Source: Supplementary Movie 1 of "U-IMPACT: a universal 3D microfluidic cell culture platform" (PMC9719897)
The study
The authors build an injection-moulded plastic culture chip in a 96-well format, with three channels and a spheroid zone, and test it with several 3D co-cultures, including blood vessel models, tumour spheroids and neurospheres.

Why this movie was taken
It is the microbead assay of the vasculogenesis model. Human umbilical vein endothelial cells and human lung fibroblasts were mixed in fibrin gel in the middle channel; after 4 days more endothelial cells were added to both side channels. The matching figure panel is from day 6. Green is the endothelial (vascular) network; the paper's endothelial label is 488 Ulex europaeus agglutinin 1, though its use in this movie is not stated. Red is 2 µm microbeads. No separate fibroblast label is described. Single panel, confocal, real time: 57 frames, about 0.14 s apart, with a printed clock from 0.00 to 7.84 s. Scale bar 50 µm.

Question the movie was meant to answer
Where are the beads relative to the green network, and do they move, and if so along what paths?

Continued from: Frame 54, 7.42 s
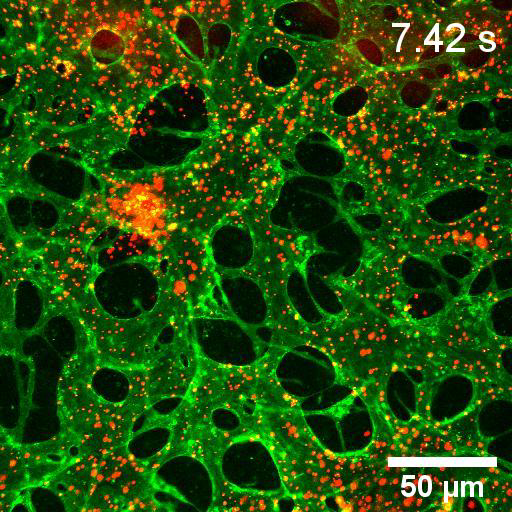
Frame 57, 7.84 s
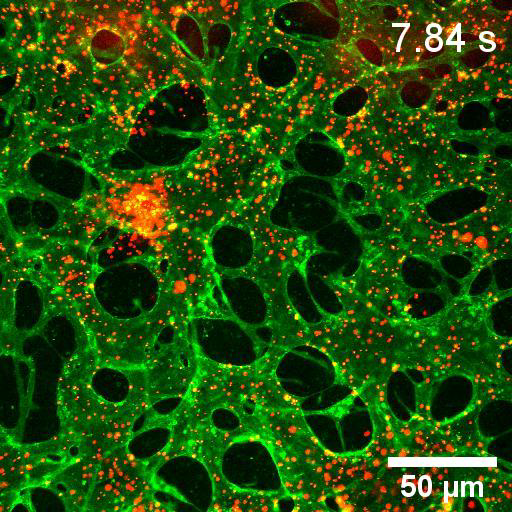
The plexus is still perfused at the end of the movie. Beads keep accumulating in the lumen left of the large round island beneath the aggregate, where their number about doubles between 7.14 and 7.84 s. They crowd past the bead that stopped on that island's border by 3.50 s, which has stayed in place for more than 4 s since.

Loose beads in the broad lumen form a band below the large island at 7.56 s, spread through its middle by 7.70 s, and are densest along that island's lower edge by 7.84 s. The side passage is well loaded at its upstream end. Near the right edge, several beads remain beside the fixed core, two of them still since about 4 s. Several beads on the endothelium below the large island also hold their places, probably bound or internalised.

Over nearly 8 s, the endothelial network therefore carries beads in steady directions around stationary matrix islands, while a few stop and stay on its walls. I saw no mobile bead cross an island. Many slow routes can be followed, but depth and most fast routes stay unresolved.

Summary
Endothelial cells cultured with lung fibroblasts in fibrin formed a broad, sheet-like plexus around rounded islands, probably matrix pillars. The endothelial area acts as connected, perfusable lumens: 2 µm beads move through it far faster than diffusion allows, in directions that stay the same for the whole 7.84 s, so flow, probably pressure-driven, carries them. Slow beads creep along at roughly 4–14 µm/s, typical shifts in several branches are about 15–60 µm/s, and one large bead crossed the broad lumen at about 70 µm/s (5.46–5.88 s). This spread fits laminar flow, slower near walls. Bead numbers in view rise by about a quarter. Most local crowding and thinning is no larger than random spacing of beads would give, so distinct batches are not established; the clearest lasting local rise is in the lumen left of the large round island beneath the aggregate, where beads about double after 7.14 s. A second population stays put: the aggregate, clumps and beads on endothelial borders, probably bound, internalised or lodged. Borders and islands keep their shape, so moving fluid, with no visible remodelling, explains the changes.

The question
Most beads lie over the endothelial network; a few stationary ones overlie islands. Many beads move, and their paths run between the islands. Nearly 300 slow beads could be followed, and none clearly crossed an island. Beads converge on the right flank of the upper-central island. The stream then runs around its upper edge into the broad lumen, and toward the aggregate and the central round island. From there beads leave along the lumen left of the large round island and the lower broad lumen, while the passage beside the central round island also drains away from the broad lumen. A separate stream runs inward from the right edge and past the partitioned island. Links between these stretches are inferred from local directions, since no bead was followed through the whole network. Most fast beads cannot be matched one by one. A single optical view cannot prove that beads are inside lumens.

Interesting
First, capture was seen as it happened. One bead slid along the lumen left of the large round island, slowed from about 1.7 s, stopped on the endothelial border by 3.50 s and stayed to the end. Two small beads stopped beside the core near the right edge by about 4.06 s, while most newcomers there left. The stopping is fairly certain; adhesion, uptake or a slow-flow pocket could each cause it. Imaging for minutes at two flow rates, with z-stacks and an uptake inhibitor, would test this.

Second, stationary beads overlie a few islands although most islands are empty. They could have entered matrix through earlier wall gaps, or lie in endothelium at another depth. Confidence is low. Z-stacks with a junction label and a fluorescent dextran leak test would separate these.

Third, the plexus is wide, with pillar-like islands, some crossed by thin strands. The strands could be slender vessels, endothelial processes or fibroblasts, and might mark islands being divided or vessels regressing. The shape is clear, its meaning is a guess. Imaging over days with separate endothelial, fibroblast and basement-membrane labels would tell.

